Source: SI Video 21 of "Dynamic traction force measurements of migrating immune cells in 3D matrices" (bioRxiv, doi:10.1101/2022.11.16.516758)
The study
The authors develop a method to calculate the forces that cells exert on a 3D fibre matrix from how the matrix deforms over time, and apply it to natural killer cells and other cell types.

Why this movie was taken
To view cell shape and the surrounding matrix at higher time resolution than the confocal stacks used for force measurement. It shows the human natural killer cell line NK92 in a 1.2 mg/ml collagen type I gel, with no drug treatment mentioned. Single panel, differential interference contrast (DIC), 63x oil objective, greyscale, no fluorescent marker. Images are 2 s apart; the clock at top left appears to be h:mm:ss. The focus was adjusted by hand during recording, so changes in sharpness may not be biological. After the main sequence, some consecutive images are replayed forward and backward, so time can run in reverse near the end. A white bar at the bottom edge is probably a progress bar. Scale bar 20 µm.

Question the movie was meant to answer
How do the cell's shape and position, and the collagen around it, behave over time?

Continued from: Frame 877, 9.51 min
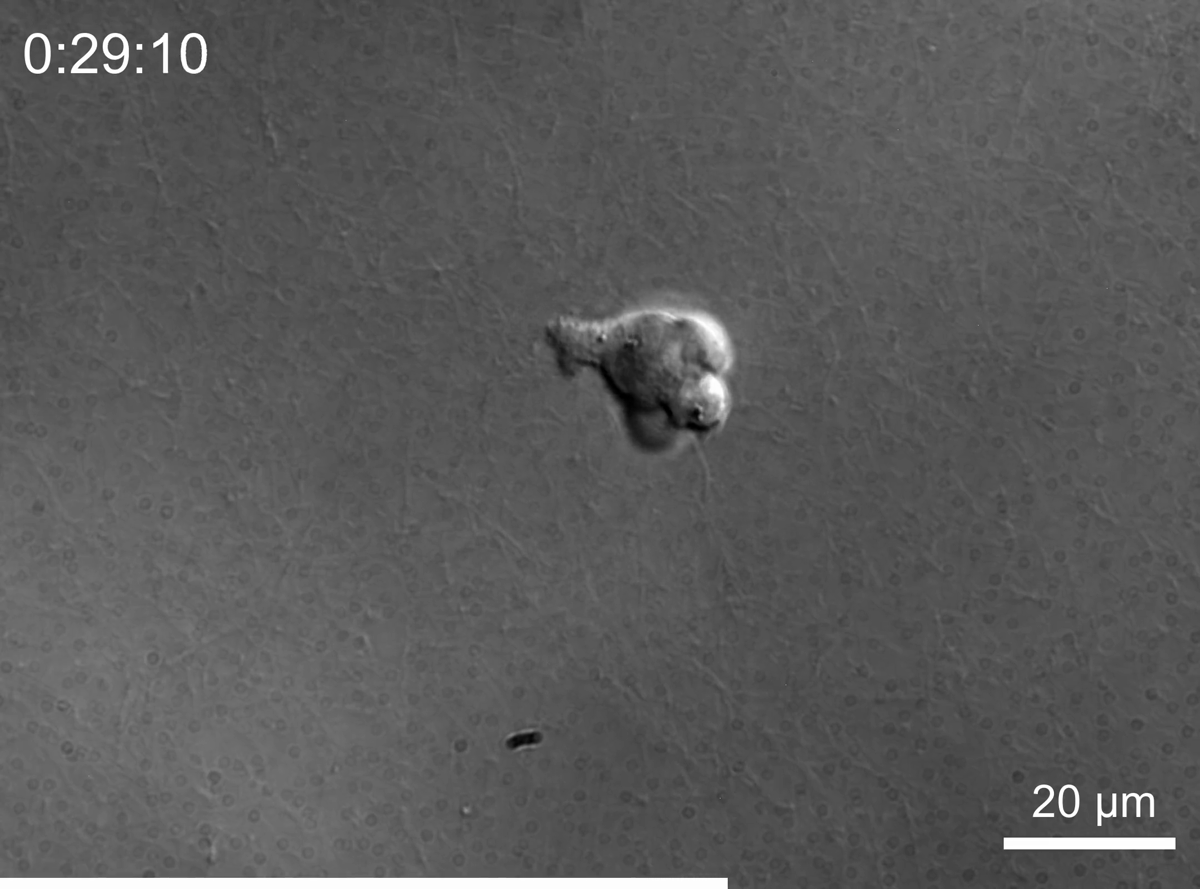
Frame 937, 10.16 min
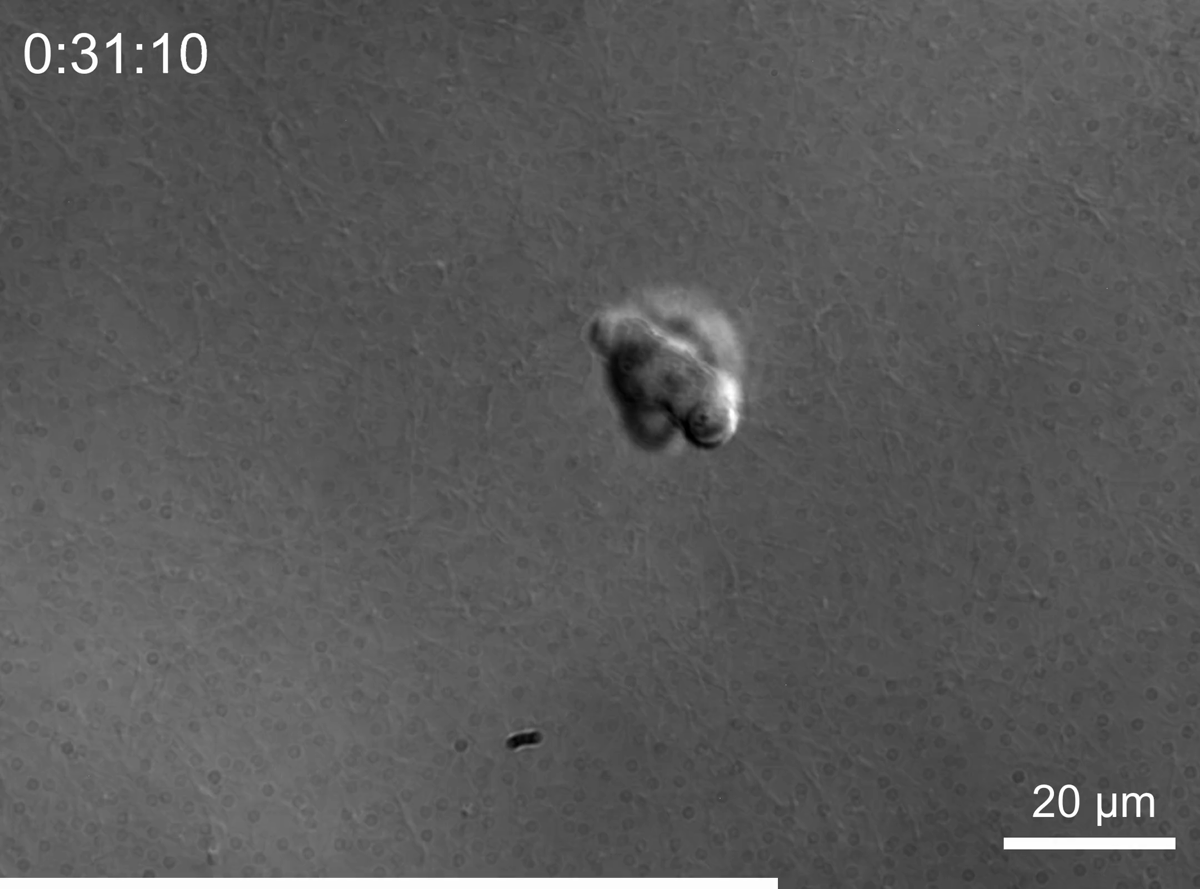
The NK92 cell is pulling in its last rear extension and moving that volume into lobes at different depths. The tail tip, which had stalled again, retracts about 5 µm, fastest at roughly 4 µm/min from 29:30 to 30:10. Bright granules at the tail's base enter the main body by 29:50, and the ragged, forked tip becomes a smooth knob. This fits myosin II contraction once rear anchors give way or the tail is unwedged; a faint thread behind the tip from 30:10 could be a retraction fibre or collagen.

The leading-corner lobe extends about 2 µm by 29:50, then nearly stops. Meanwhile, the adjacent upper lobe leaves the plane while the fibrils stay sharp, so this shift is probably real movement in depth. The straight ridge separating it from the sharp body could be a fold or a fibre indenting the cell.

Collagen ahead of the front is drawn in a little more, to nearly 0.7 µm since the slack phase at 24:00, and holds there from 30:00 to 30:40. The strand beside the leading lobe has moved a similar distance toward the cell. No recoil follows the tail retraction, so the load at this stage is carried mainly at the front. Refocusing from 31:00 then prevents comparison.

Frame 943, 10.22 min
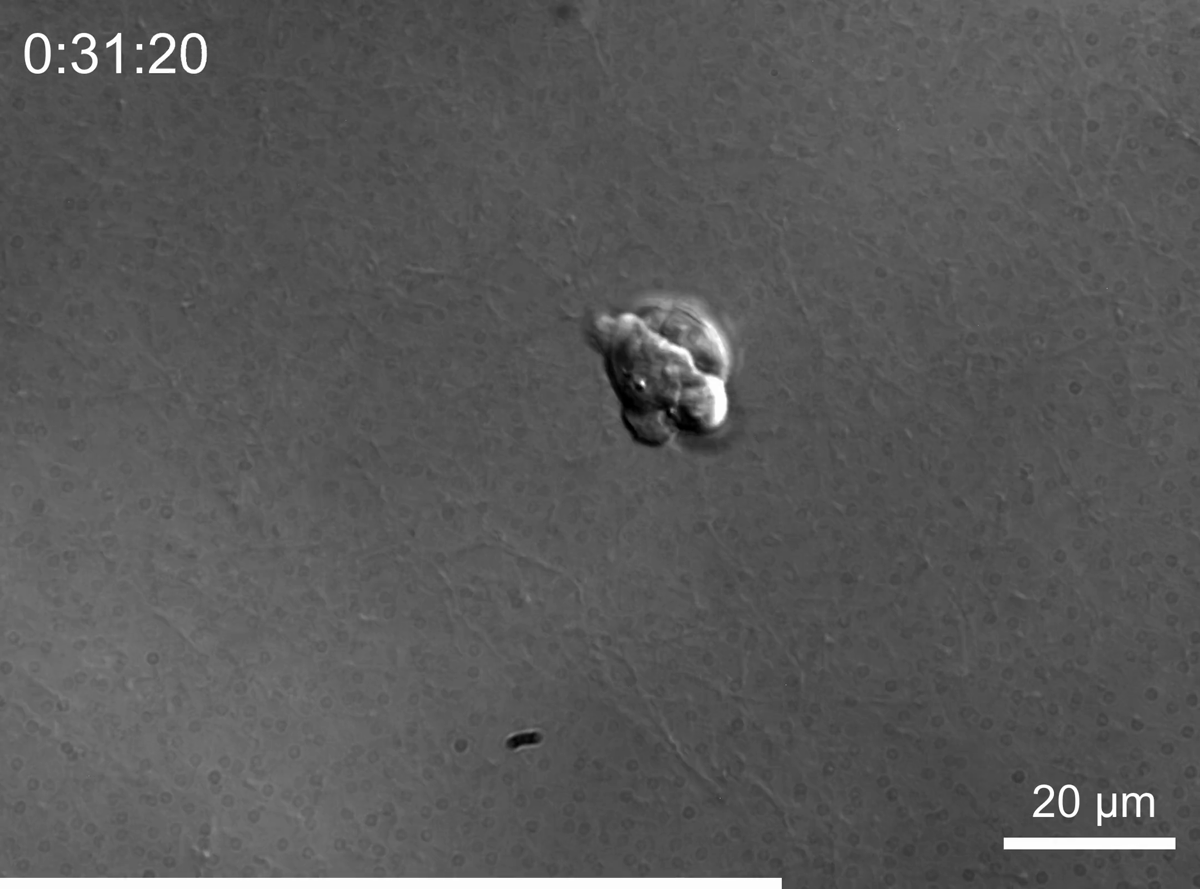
The NK92 cell probably changes little in these 10 s. The fibril pattern is replaced and the lobes change sharpness together, almost at once, so this is refocusing. The new plane shows where the cell put its volume: the upper lobe, previously a blur, is a broad dome extending about 6 µm beyond the ridge, with textured cytoplasm inside. That supports the earlier reading that the cell has pushed a large share of itself to another depth, so growth measured in one plane missed part of its advance.

The ridge persists but now looks curved and stepped, which favours a fold between overlapping lobes over a taut fibre. Fine lines across the dome could be membrane wrinkles or collagen lying over it. The two lower lobes remain split by a cleft, where a thin line runs into the body, possibly a fibre holding them apart. The nucleus cannot be identified. Different fibrils are now in focus, so collagen strain cannot be compared across this step.

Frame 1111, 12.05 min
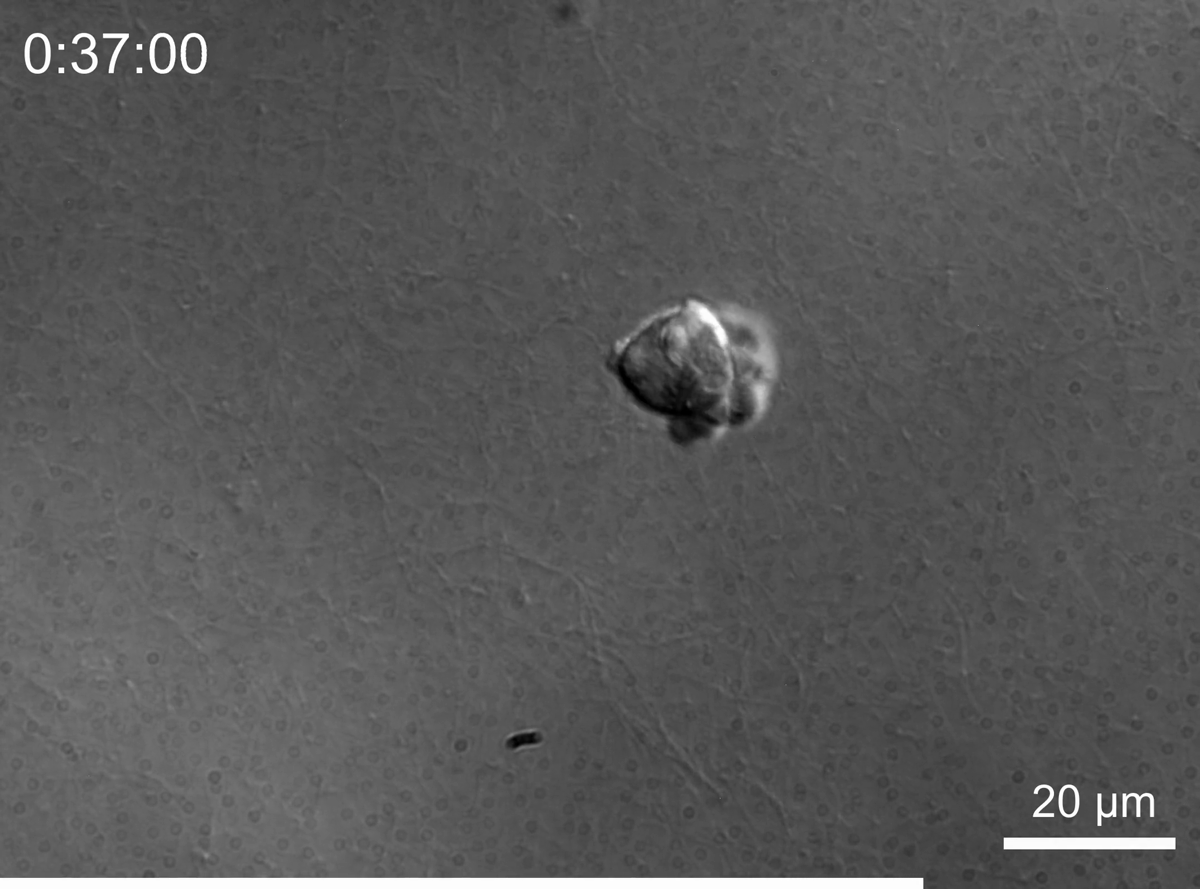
The NK92 cell is turning again: it absorbs its old extensions, rounds up, then pushes out a new front on another side. The rear knob retracts about 1.5 µm between 32:20 and 33:20, and by 34:10 the lower lobes, including the former leading corner, have shrunk from ragged buds into the body. Clefts fade by 35:10, along with the ridge, which further supports a fold over a fixed fibre.

From about 33:20 the side beyond the dome advances steadily, by 3–5 µm at 37:00 depending on how its blurred margin is read, ending as a large defocused lobe behind a new sharp edge. The opposite edge stays put, so the cell is stretching again. Myosin II contraction probably returns cytoplasm from blocked lobes and pressurises the new one. Bright granules stay mostly near the abandoned side.

From 32:30, collagen ahead of the new front is drawn in by about 0.2 µm, while collagen beyond the absorbed knob moves away by a similar amount. The cell thus seems to shift its grip from the old rear to the new front, more weakly than in its earlier pulls. By 37:00 the rear is pointed and a faint strand approaches it, which could mean tethering, though a focus change could also expose the point.

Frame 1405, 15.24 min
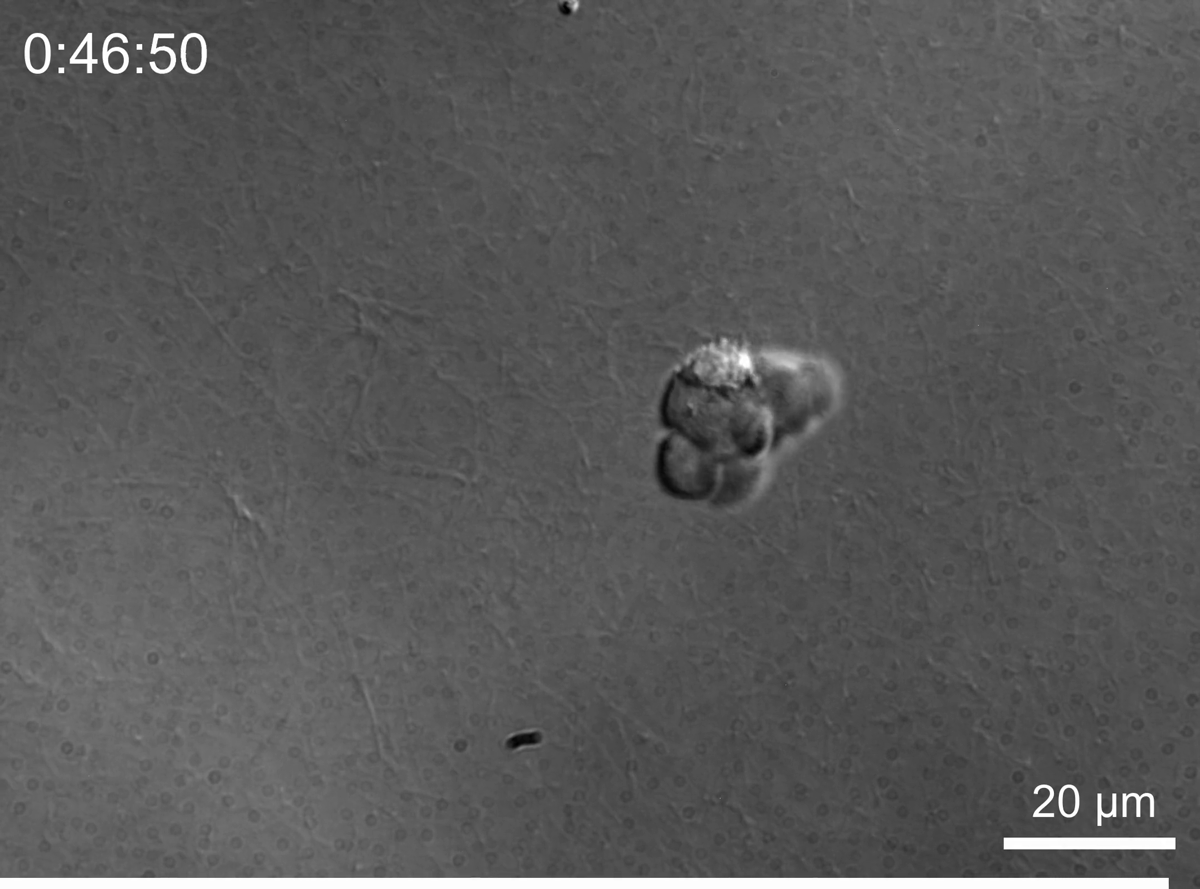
The NK92 cell abandons another front and throws its volume into new lobes on two sides. The pointed rear persists and narrows to a tail by 38:40, which supports a real trailing end, and its tip is drawn in about 3 µm by 40:20. The front gains 4–5 µm by 41:50 as rounded lobes, then loses 3–4 µm as the cell compacts by 45:10. A dark blur beside the tail resolves into lobes after refocusing near 41:40, so the cell was again spread across depths.

By 46:50 a defocused lobe extends roughly 6 µm beyond the compacted edge, and a pair of cleft lobes pushes about 5 µm in another direction. The far side withdraws about 3 µm into a crumpled, spiky cap. Myosin II probably contracts there and drives cytoplasm into yielding gaps; the cap could be surplus membrane, retraction fibres or a microvillus-rich uropod.

Collagen ahead of the front is drawn in by 0.1–0.15 µm up to 39:00, while fibrils behind the tail move away by about 0.2 µm as it is drawn in, consistent with the tail giving up a hold. From 43:30 to 46:50 the gel shifts by less than 0.2 µm, inward in some places and outward in others. Pulling is therefore weak and local here, and refocusing prevents comparison across the whole interval.

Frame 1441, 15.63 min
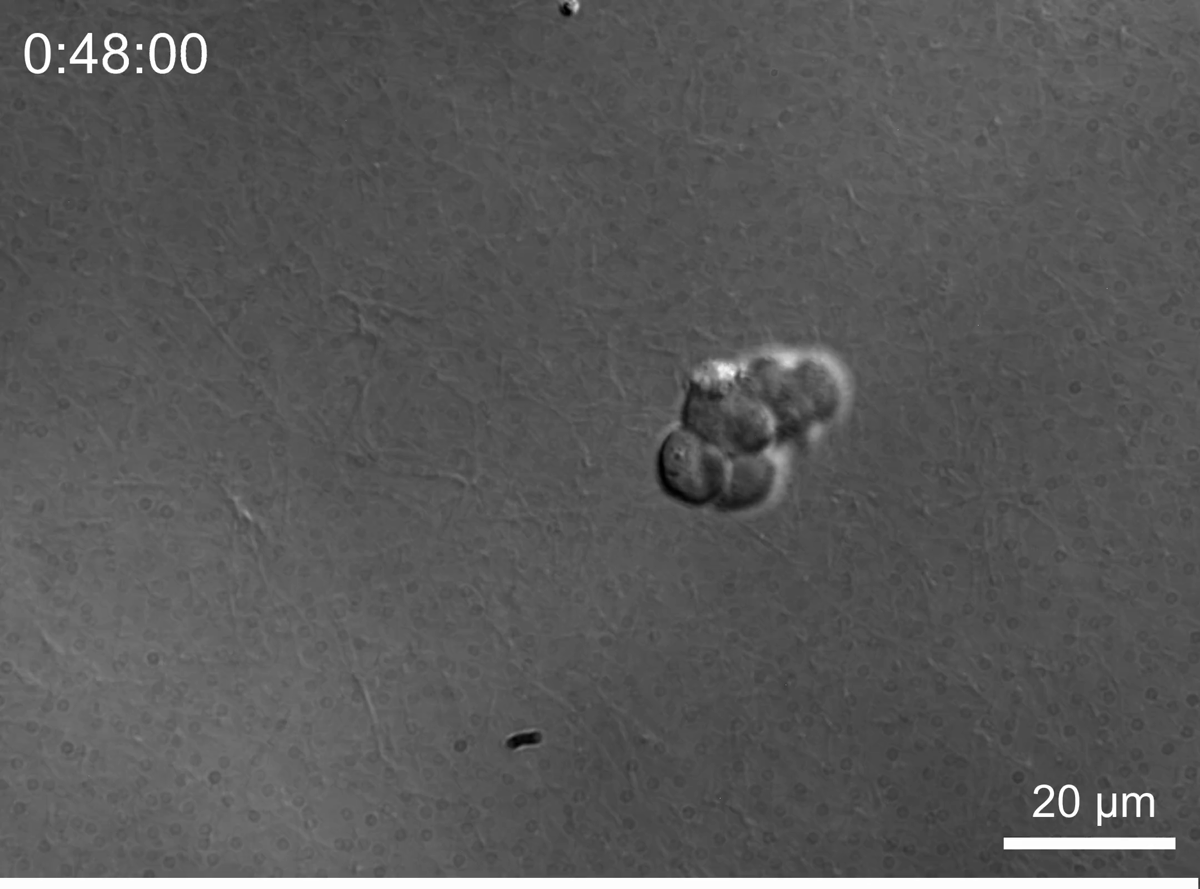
The NK92 cell is emptying its middle while keeping both groups of lobes, so neither direction has won yet. The flank of the central body draws in by nearly 3 µm, and the crumpled cap by about 2 µm as it narrows to a small tuft. Both moves are mostly done by 47:40 and then slow. Myosin II contraction there probably drives cytoplasm outward. The upper lobe and one of the cleft lobes each gain only 1–1.5 µm, so some volume may be going into depth. A rounded bulge rises beside the cap by 47:10, perhaps a new bleb.

A small granule shows in the other cleft lobe from about 47:40. It may have flowed in from the body, or come into focus there. The clefts persist, as expected if fibres pin them. The shrinking cap fits a contracting rear with surplus membrane, though a uropod remains possible.

Faint threads beside the withdrawn flank could be retraction fibres or collagen. Distant strands hold still, with no clear inward pull.

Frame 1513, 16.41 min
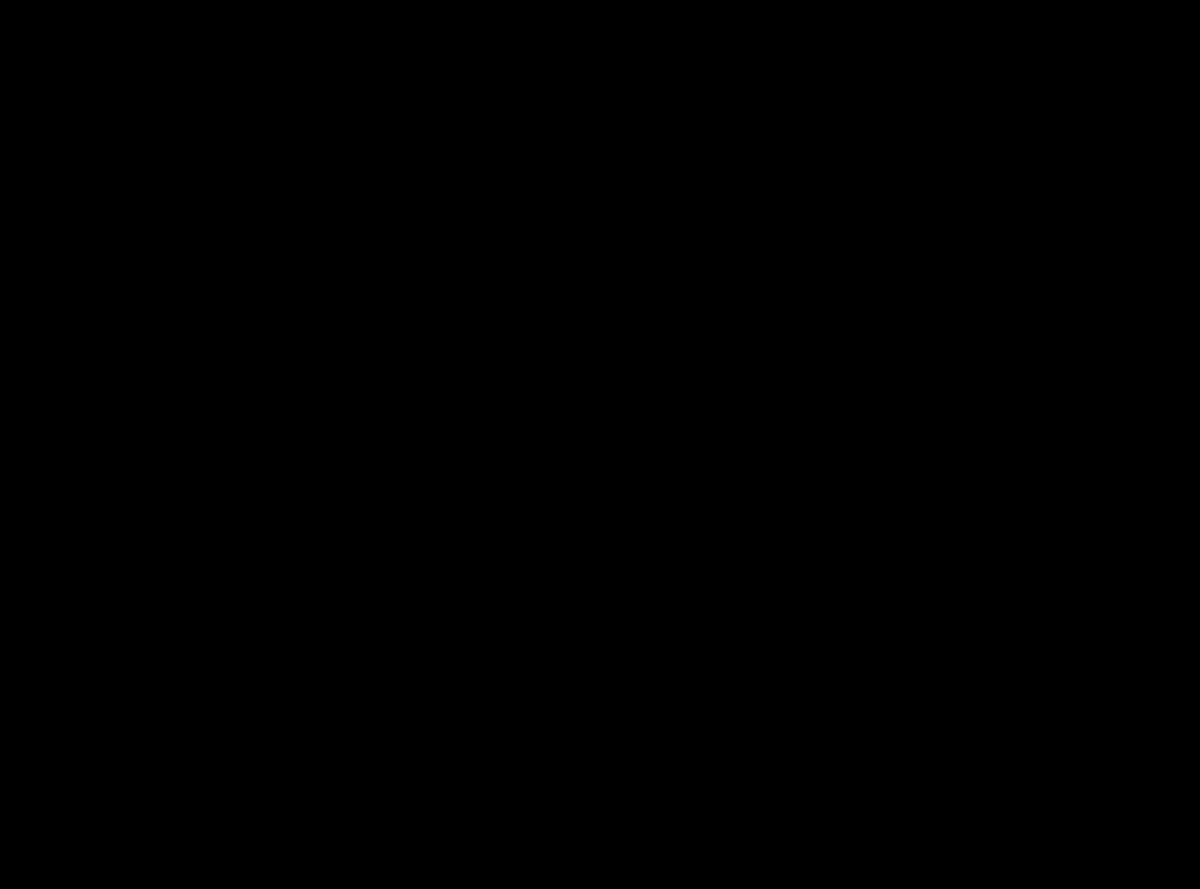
The NK92 cell cannot be followed over this interval: the picture is entirely black, with no cell, collagen or clock, so this is a break in the movie and not lysis or escape from the field. The cell was last seen at 48:00, still intact and spread between the upper lobe and the paired cleft lobes, with the small bright tuft on its contracting side. Which direction won is therefore unknown, as is whether the tuft was a uropod or surplus membrane.

Up to that point, the evidence supports repeated switching of fronts, with cytoplasm and granules squeezed from lobe to lobe, probably by myosin II contraction. It also supports real pulling: collagen within about 15 µm moved toward the cell by a few tenths of a micrometre in two clear episodes, from about 14:00 to 19:00 and from about 26:00 to 30:00, with a slack phase between them. Strain out of the plane remains unseen.

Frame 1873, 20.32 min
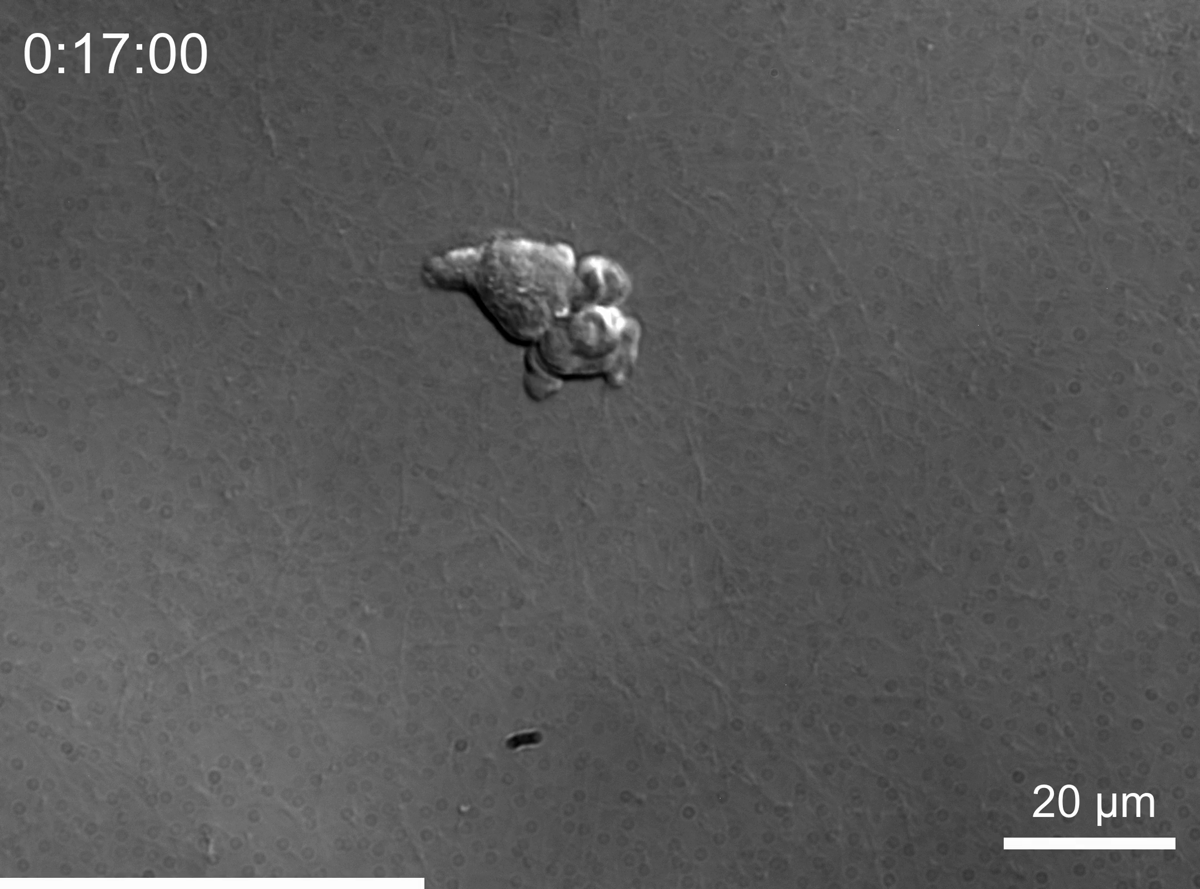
The NK92 cell has not moved on from its 48:00 shape: the clock has returned to 11:00, and images one minute apart are now shown forward, backward and forward again before the next minute, so the outcome after 48:00 stays unknown. Viewed this way, the switch of front looks like trial and error followed by a grip on the matrix. A small flank bulge present at 12:00 is gone by 13:00, when the body is smooth and round, and new buds stand out by 14:00. Such short-lived buds fit blebs that re-form an actin cortex and retract, until one finds a gap that yields.

The old front breaks into smaller lobes by 14:00 and is almost gone by 16:00, while the new side gains roughly 5 µm, then little more by 17:00. The tail tip barely moves, so the rear probably anchors the cell.

The collagen hardly changes from 12:00 to 14:00. From 14:00 to 15:00 it moves toward the cell on nearly all sides, including about 0.2 µm behind the tail; in the next two minutes the pull grows mainly around the new front. By 17:00 the average is about 0.35 µm within 15 µm. Pulling thus starts as the surviving bud becomes a lobe, perhaps because it has gained a foothold.

